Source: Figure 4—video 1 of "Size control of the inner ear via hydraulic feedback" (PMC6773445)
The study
The authors use live confocal imaging, physical modelling and pressure measurements in zebrafish embryos to study how the size of the developing inner ear is controlled. At this stage the ear is the otic vesicle, a closed epithelium around a fluid-filled lumen, lying between hindbrain and skin.

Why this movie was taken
The right vesicle was pierced with a glass needle, which was withdrawn before imaging; the left vesicle of the same embryo is the unpunctured control. The caption gives the line as Tg(actb2:Hsa.H2B-tdTomato; actb2:mem-citrine), nuclei and membranes; only green is displayed, presumably membrane citrine. Layout: large panel XY (caption: "saggital"), top panel transverse XZ, right panel apparently the third orthogonal plane (YZ); coloured lines mark the section positions. The punctured ear is presumably at image right, where the red line passes. The clock runs 27:00 to 32:50, apparently hours:minutes post-fertilization; stated interval 5 min. Sampling 0.4 µm in XY, 1.0 µm in Z. Scale bar 50 µm.

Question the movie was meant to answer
How do the size and shape of the punctured and unpunctured vesicles compare over the hours after puncture?

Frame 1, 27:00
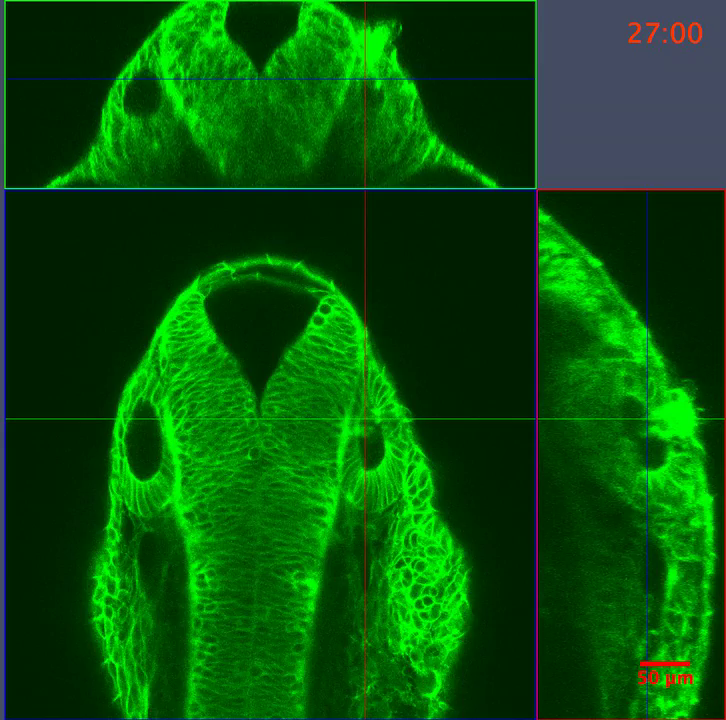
The otic vesicle is a closed epithelial sac that will become the inner ear, and its apical surface faces a fluid-filled lumen. Ion transport across such epithelia is known to draw water in by osmosis. Because cell junctions seal the lumen, the fluid builds up pressure, which stretches the wall until tension balances it. Puncture tests this by dumping fluid and pressure from one ear while its sibling keeps growing. If pressure normally restrains fluid entry, the drained ear should refill faster than the control and catch up.

At 27:00 the membrane label outlines a smooth, oval control lumen, roughly 80 µm long, as expected of an inflated sac. Its wall is thin toward the skin, while tall columnar cells, probably thickened sensory or neurogenic epithelium, line one end. The punctured ear's lumen is clearly shorter and narrower, and the transverse section barely catches it. It has therefore lost much of its fluid but has not collapsed completely, and its columnar cells at the same end remain orderly. A dense, irregular membrane-rich mass bulges from the skin above it, probably damaged or extruded cells at the needle wound. The hindbrain between the ears looks intact, with its ventricle open. Whether the hole has resealed cannot be judged yet.

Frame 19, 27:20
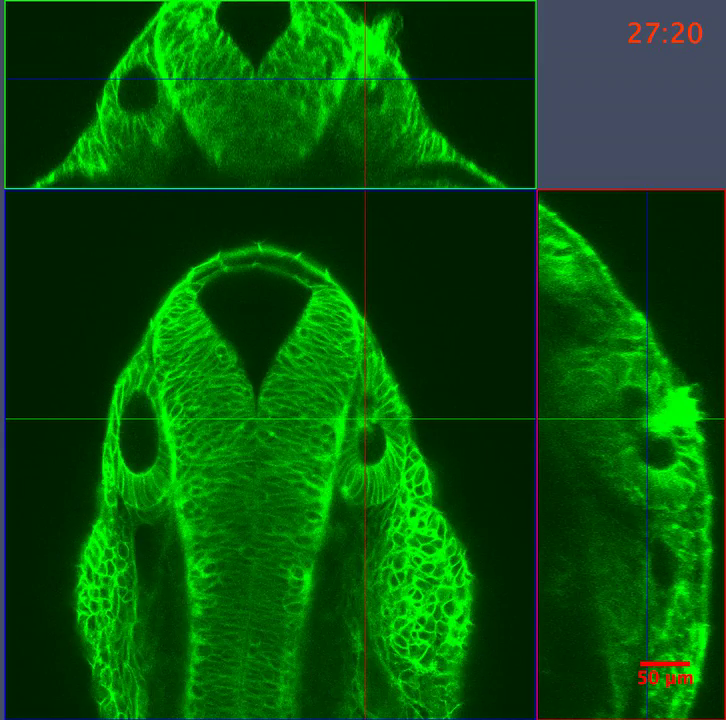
Over these 20 minutes the punctured ear has not begun a measurable recovery. Its lumen stays about half the length of the control's and keeps the same outline. Its section grows by less than a tenth, less than the roughly 15% apparent gain in the control, so both changes could come from the embryo shifting through the optical section. Slow leakage, or inflow still too small to see, would both fit.

In the third plane the lumen shows as two small profiles, one on each side of a wedge of damaged tissue, and neither clearly opens up. The punctured ear's columnar cells still fan around one end of the lumen, so the epithelium remains polarized and could resume fluid transport. The membrane-rich mass persists at the wound, and resealing still cannot be judged.

Hindbrain progenitors next to the ventricle appear to keep cycling: two rounded cells at its edge on the punctured side are gone from this plane, and other rounded profiles have appeared near the ventricle, as expected for mitosis at the apical surface. The damage therefore looks local.

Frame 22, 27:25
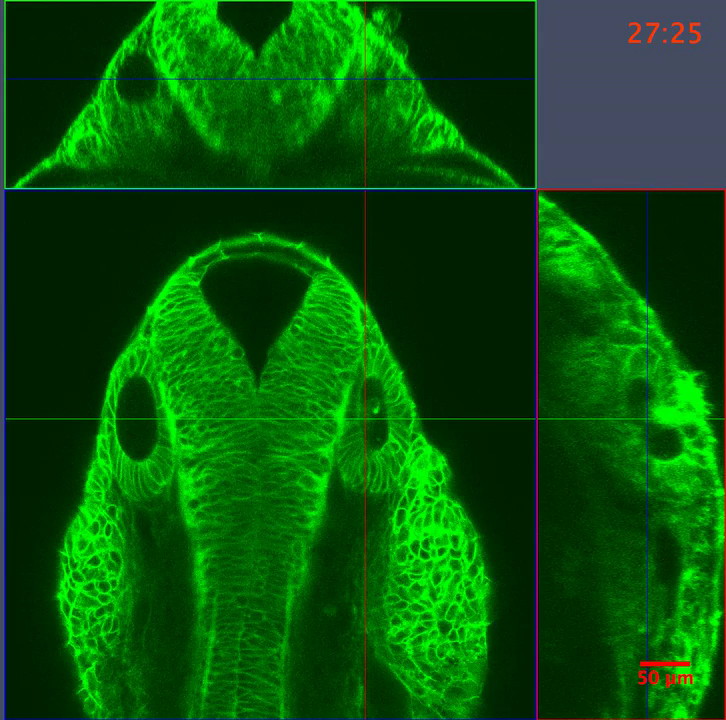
The punctured ear is probably still mostly deflated. Its lumen appears to lengthen to about 70 µm against the control's 85 µm, but this jump over five minutes is too fast to read as refilling, because the embryo has moved and the section now cuts nearer mid-depth of the control lumen. The short lumen seen until 27:20 therefore depended partly on the section level.

At this level the punctured lumen is a narrow slit, only about half to two-thirds the control's width, between thick walls of columnar cells. Losing fluid would let stretched cells shorten along the surface and grow taller, although the oblique cut could exaggerate this. A membrane-bright fragment lies inside, probably debris or an extruded cell from the needle track.

In the third orthogonal plane, the wound mass still reaches inward to the lumen's edge. It might be plugging the hole, but resealing is not shown.

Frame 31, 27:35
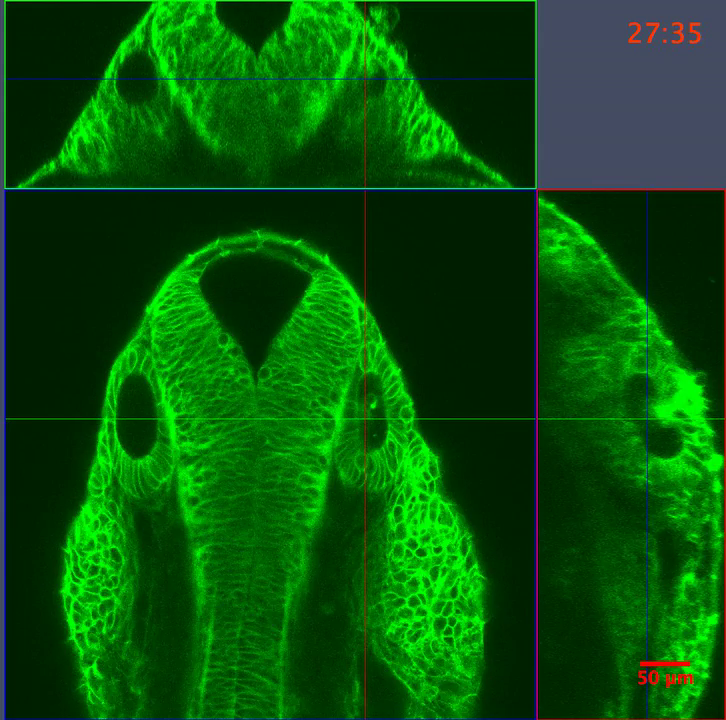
The punctured ear may be starting to regain fluid, but the evidence is still weak. In the main section its lumen is about as long as at 27:25, roughly 75 µm against 85 µm for the control, and still less than two-thirds as wide. In the third plane, however, the two lumen profiles on either side of the wound wedge have opened, together covering nearly half as much area again as at 27:25 and about a third more than at 27:20. The lumen also shows more clearly in the transverse section. If real, this would fit a resealed or plugged wall that can retain transported fluid. The skin outlines show that the embryo has shifted again, so a different cut through an irregular lumen could produce part of the gain.

The two profiles are probably parts of one cavity indented by damaged tissue, although the connection is not resolved. The fragment inside the lumen persists and the columnar cells remain orderly, so the epithelium has not visibly broken down around the wound.

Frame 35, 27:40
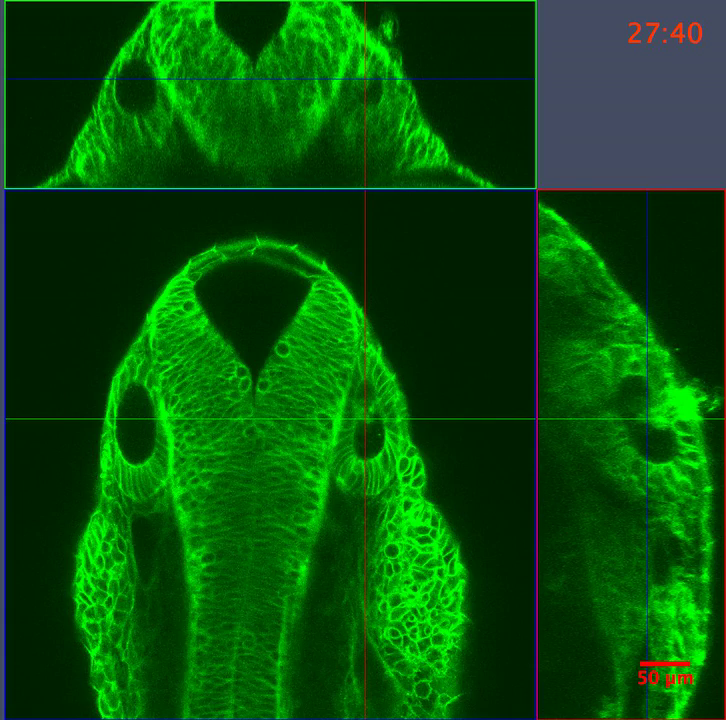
The punctured ear may now be refilling beside the wound, although its main section shows nothing of it. There its dark lumen is back to roughly 40–45 µm long, with damaged tissue closing off its far end, while the control remains near 80 µm. The embryo has shifted again, with a wider hindbrain ventricle and a narrower body outline in this plane. A different cut through an indented cavity explains this better than sudden leakage.

In the third orthogonal plane, both lumen profiles are larger and reach deeper, nearly meeting beneath the wedge of damaged tissue. Their combined area is about half as large again as at 27:35, and roughly double that at 27:25. Drift probably contributes to so fast a step, but the increase has run in the same direction over three successive time points, which favours one dented cavity that is beginning to fill. Membrane-bright fragments now extend beyond the skin at the wound, probably damaged cells being shed. Neighbouring columnar cells remain orderly, so the injury still looks local; resealing remains unproven.

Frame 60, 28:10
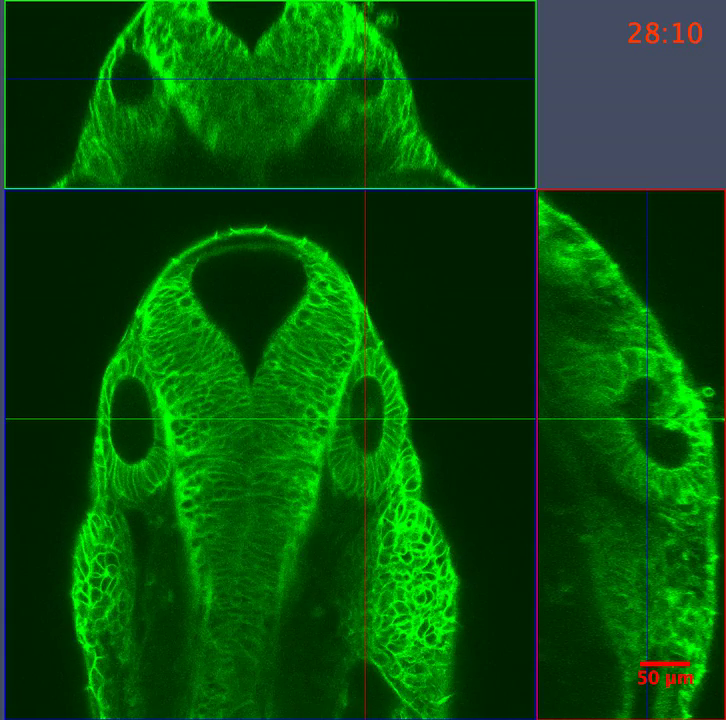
The punctured ear is now probably holding and regaining fluid. In the third plane its two lumen profiles have joined along the deep side, by about 28:00, into one bent cavity that wraps beneath the wedge of damaged tissue. That cavity's area grows by roughly half between 27:40 and 28:10, in small steps and with little drift after 27:55, so it is hard to dismiss as a change of cut.

In the main section the lumen opens to nearly 80 µm and stays about that long. At about 35 µm wide, it is still narrower than the control, now roughly 87 by 44 µm, and its first jump owes much to the embryo shifting. The ear's lateral wall together with the skin is about 26 µm thick, against 15 µm on the control side, so its cells are still tall, as expected of a wall under little stretch. The transverse profile also remains much smaller than the control's.

The wound mass flattens against the skin, leaving a small rounded fragment outside. Damaged cells are probably being shed while skin closes. The fragment inside the lumen disappears only in the last frame, so it may simply be out of plane. Resealing is plausible but not directly shown.

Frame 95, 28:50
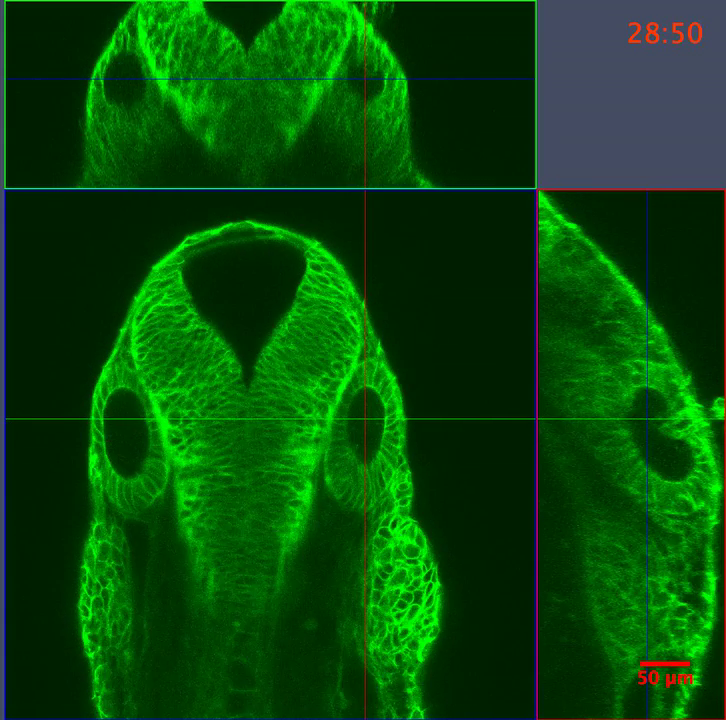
The punctured ear keeps refilling as a single bent cavity. In the third plane the lumen widens gradually until 28:50, by something between a tenth and a third depending on where its edge is drawn, and the notch under the wound becomes shallower without disappearing. Returning fluid could be pushing the dented wall outward, while shedding and repair of damaged cells shrink the wedge; the membrane-dense area at the wound also shrinks steadily. Drift of the cut may add to the effect.

The lateral wall supports filling: with its covering skin it thins from about 26 to 22 µm, while the control side stays near 15 µm, as expected if the tall cells are being stretched again. In the main section the punctured lumen changes little, at about 80 by 37 µm, but the haze across it has largely cleared, which fits a deeper cavity. The control is about 90 by 47 µm, and the transverse profile is still only about half the control's, so catch-up is far from complete.

Thick columnar epithelium still bulges into the punctured lumen's far end. A membrane-bright fragment remains outside the skin. Fluid retention supports a resealed wall, but closure itself is not seen.

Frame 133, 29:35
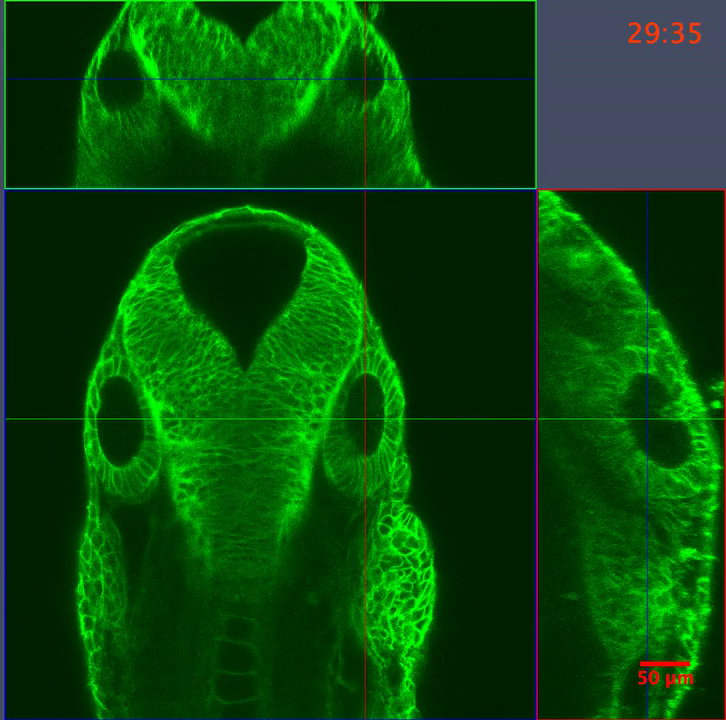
The punctured ear keeps filling, now mainly in depth. In the transverse section its profile grows from about half the control's area to about 70%, although the embryo also shifts around 29:05. In the third plane the lumen broadens after about 29:20, and the notch under the wound becomes shallower but is still present at 29:35. Membrane-rich spikes project into the lumen there at 29:05 to 29:20, probably damaged cells or debris not yet cleared. Accumulating fluid is probably pushing the wall outward while neighbouring cells repair the lining. This strengthens the case for a sealed wall, although pressure itself is not measured here.

In the main section the punctured lumen is about 83 by 39 µm, against roughly 91 by 48 µm for the control. The lateral wall holds at about 22 µm, still thicker than the control's 15 µm.

The injured ear's own epithelium is also proliferating. A cell rounds up against the lumen at 28:55, and another at 29:05 is replaced at 29:10 by two adjoining cells with a new membrane between them, which stand as columnar neighbours by 29:20. This looks like a completed division, in an epithelium that is otherwise orderly.

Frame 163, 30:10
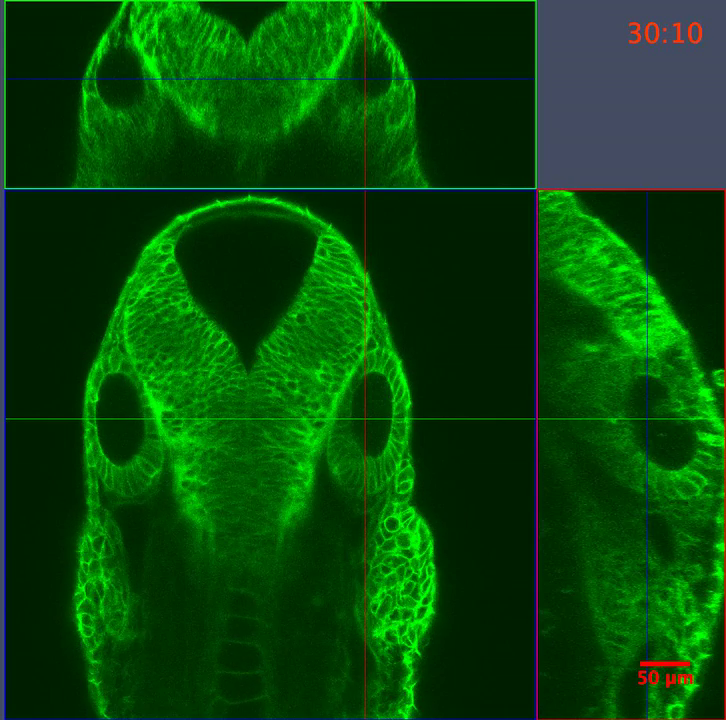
The punctured ear is holding its fluid and possibly still filling slowly, but the wall at the wound is not yet smooth. In the main section its lumen is about 87 by 41 µm, against roughly 92 by 49 µm for the control. The gain since 29:35 is only a few micrometres, and the head has shifted sideways, so slow growth fits but is not proven. The lateral wall with its skin is only about a micrometre thinner, and the transverse profile stays near 70% of the control's.

In the third plane, membrane-rich spikes again project into the lumen beneath the wound at 29:40 to 29:45, and an indentation remains at 30:10. From 29:50 the cut lies closer to the hindbrain, whose neuroepithelium enters this view, so the narrower upper lumen is not evidence of renewed collapse.

The columnar cells at the far end stay orderly and a rounded fragment remains outside the skin. Repair and clearance at the wound probably continue while the lumen retains fluid.

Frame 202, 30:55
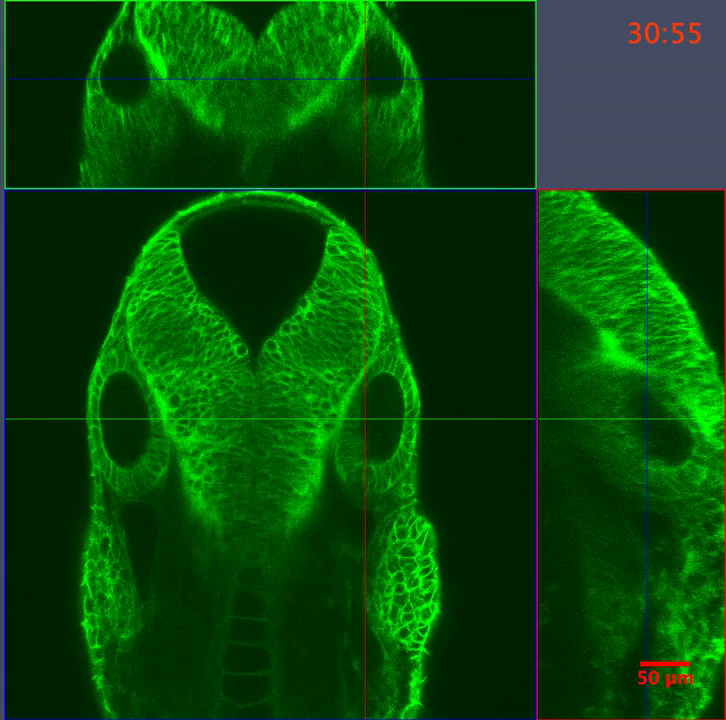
The punctured ear appears to be growing alongside its sibling, holding fluid rather than clearly outpacing it. In the main section its lumen reaches about 90 by 42 µm, against roughly 95 by 51 µm for the control. Both have gained a few micrometres, so the length gap is small, but the punctured ear remains visibly narrower. Its outline is a smooth oval, and the skin and outer wall beside it are continuous at this level, which fits a sealed epithelium under renewed fluid load.

The head has shifted sideways, so the third plane now passes through hindbrain neuroepithelium and catches only the inner edge of the ear. The smaller lumen and the missing wound spikes and fragment in that view therefore show neither collapse nor finished repair.

Two rounded hindbrain progenitors flank the ventricle's narrow end at 30:55, probably in mitosis at the apical surface, so the tissue beside the injured ear still seems to be proliferating.

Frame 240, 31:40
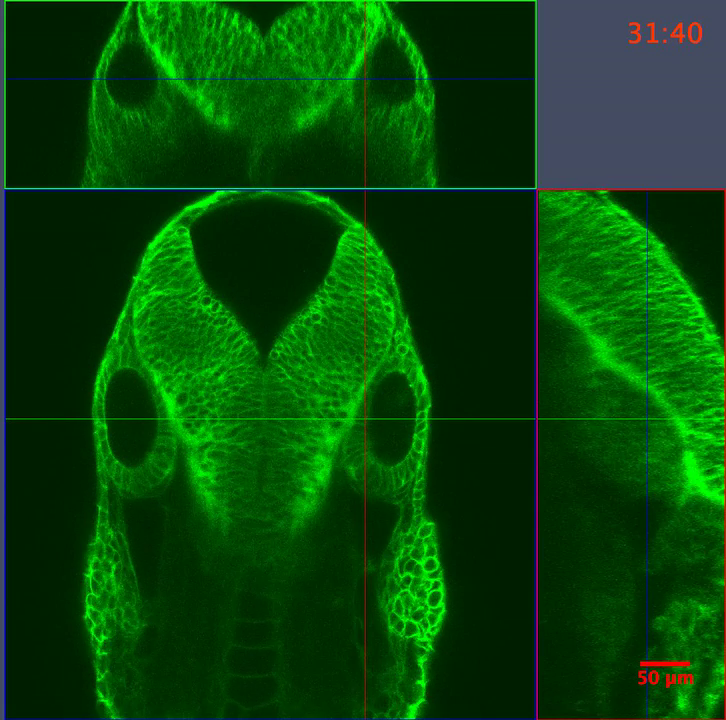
The punctured ear is now closing the gap with its sibling by widening and, more strongly, by deepening. In the main section its lumen measures about 95 by 48 µm, against roughly 100 by 52 µm for the control, so it has gained several micrometres in width while the control gained little. In the transverse section its depth rises from about 50 to just over 60 µm, almost the control's, and its profile grows by about a third while the control's barely changes. Over the same time its lateral wall with the skin thins from about 19 to 17 µm, close to the control's 15 µm, which fits renewed stretch. Faster net filling at lower pressure would explain this, since a less-loaded wall should oppose fluid entry less, but neither pressure nor flux is measured here. Clearance of debris from the upper lumen and the head's shift could add to the gain, and the inner edge of the lumen is blurred.

In the third plane, the lumen shrinks and vanishes only because the cut moves into the hindbrain, so this is not collapse, and the wound cannot be assessed there.

The rounded progenitors flanking the ventricle's narrow end are gone, while others line its walls, consistent with continuing apical divisions.

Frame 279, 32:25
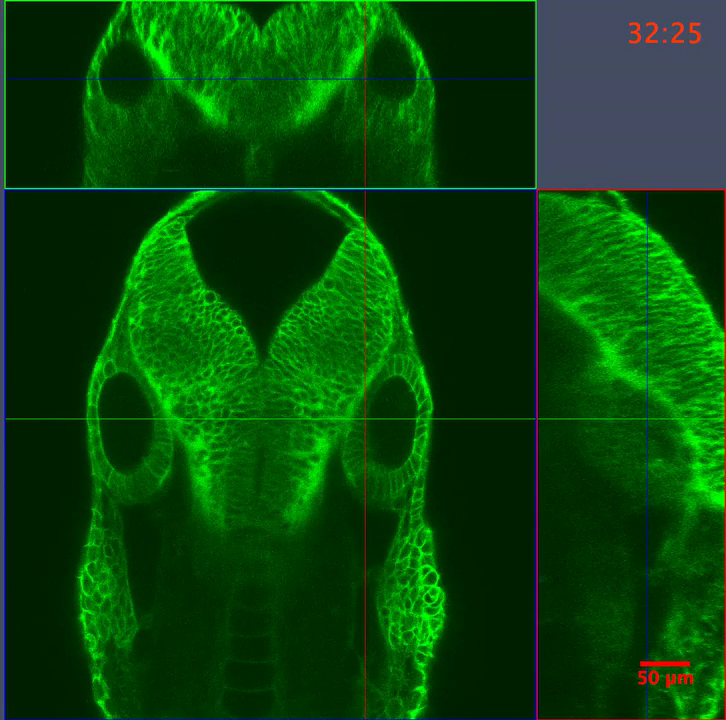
The punctured ear is now holding a nearly normal size and shape, but it does not clearly gain on its sibling in this interval. In the main section its lumen is about 96 by 48 µm, against roughly 101 by 53 µm for the control, and its transverse profile stays at about nine-tenths of the control's. Neither ear lengthens by more than the embryo's drift could explain, so the catch-up seen up to 31:40 has probably slowed, as expected if returning pressure again opposes fluid entry. The lateral wall has likewise stopped thinning, at about 17–18 µm with its skin.

Tall cells at the end of the punctured ear nearer the open ventricle, less distinct at 31:40, are again clear from about 32:00. With columnar cells at both ends and a thin lateral wall, the epithelium has kept its regional organization, although the lumen's inner edge stays soft. The wall beside the skin is continuous at this level, though the wound itself is not sampled.

Rounded hindbrain progenitors cluster at the ventricle on the control side at 31:55–32:00, then on the punctured side at 32:10, consistent with ongoing divisions.

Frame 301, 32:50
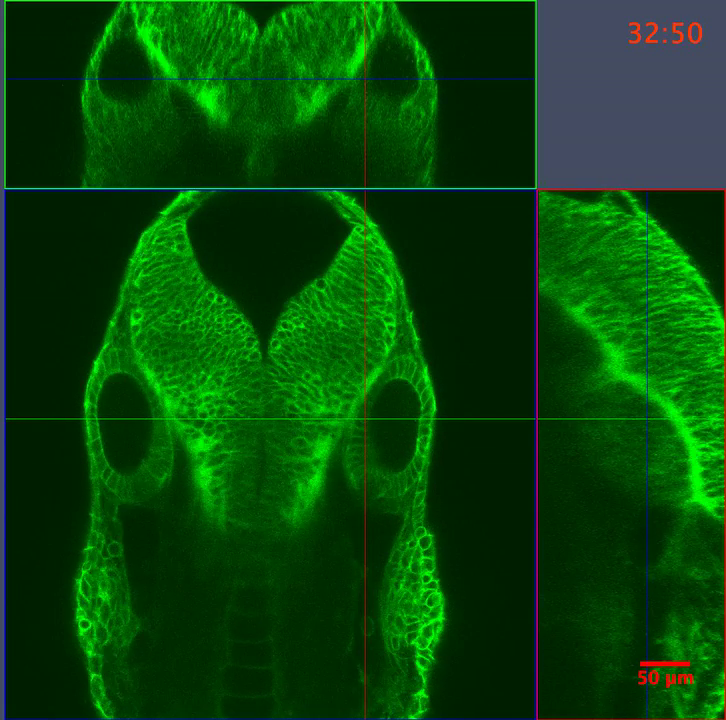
The punctured ear ends the movie as a retained, nearly normal-shaped vesicle that has almost caught up. In the main section its lumen is about 95 by 49 µm against roughly 102 by 53 µm for the control, or 85–90% of its area, little changed since 32:25. Its transverse profile is also about nine-tenths of the control's. Both ears show columnar cells at both ends, and the once-thick lateral wall of the punctured ear is now nearly as thin as its sibling's, so the two epithelia share the same regional layout.

Beside the skin the wall is continuous, but the wound is not sampled, because the third plane lies in hindbrain neuroepithelium and along its membrane-bright basal edge. Sustained retention of fluid supports resealing and continued transport.

The absolute gap has narrowed since 28:30 in both the main and transverse sections, so the punctured ear gained more lumen than the control over that time. Equal inflow to both ears would not do this; faster net inflow at reduced pressure would, though pressure was not measured and only whole-lumen volumes would settle the amount.

A few rounded hindbrain progenitors still line the ventricle, consistent with continuing divisions.

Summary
The otic vesicle is a sealed epithelial sac. Such epithelia are known to inflate by moving ions and water inward, and luminal pressure stretches the wall. Puncture removed fluid from one ear without destroying it. At 27:00 that lumen measured about 40–50 µm long against nearly 80 µm in the control, beneath a mass of damaged cells, and its lateral wall was thick. Until about 27:25, embryo drift outweighed any real change. From 27:25 to 28:10 two lumen profiles beside the wound opened and joined beneath the damaged tissue into one bent cavity, so the wall was probably resealed or plugged. That cavity kept filling, mostly in depth, while the wound mass shrank; a notch remained to 30:10. A second gain in width and depth came between about 30:45 and 31:40, then slowed. As the lumen filled, the lateral wall with its skin thinned from about 26 µm at 28:10 to 17–18 µm, against a steady 15 µm in the control. Columnar cells stayed orderly, and a cell of the injured ear's own wall divided at about 29:05–29:10. Faster refilling at low pressure is plausible, but neither pressure nor flux was measured.

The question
The movie largely answers the question. Shape recovers: the punctured ear goes from a small, dented cavity to one continuous space by about 28:00, and to a smooth oval in the main section by the end. Size recovers almost completely. Its main-section area rises from roughly a third of the control's at 27:00 to about 70% at 28:10–28:30 and 85–90% at 32:50. Its transverse profile rises from about 40–45% at 28:30 to about 90%. The control also grows, yet the punctured ear gains more in both planes, so it catches up rather than merely keeping pace. The values before 28:00 depend heavily on drift, and the wound leaves the third plane soon after 30:10. Whole-lumen volumes are needed for exact rates. In the companion movie with ouabain, which blocks the sodium pump, a punctured ear stays a narrow slit from 30:00 to 33:45, which supports refilling by ion transport.

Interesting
1. The wound clears while the lumen fills. The mass between the two lumen profiles at 27:35 shrinks to a shallower notch by 28:50, with a fragment outside the skin. Fluid may push the wall out, or repair may have to come first. Confidence in the clearance is moderate and in its cause low. Actin and dye-leak imaging, with and without blocked ion transport, would separate these.

2. The lateral wall behaves like a stretchable sheet: thick after deflation, it thins as fluid returns, while the columnar end stays tall. These regions may differ in stiffness or fate, so stretch is borne unequally. Confidence in the thinning is fairly high, although an oblique cut may exaggerate the earliest thickness; the mechanics are a guess. Regional cell heights in 3D after puncture, plus laser cuts, would test this.

3. A membrane-dense band along the hindbrain's basal edge stands out more by 31:35–32:50 beyond the ears' columnar end, because the tissue around it dims; the band itself does not thicken or brighten much there. It is probably packed axons in growing tracts, although drift to another level could explain the change. Confidence is low. An axonal reporter followed in registered volumes would test it.

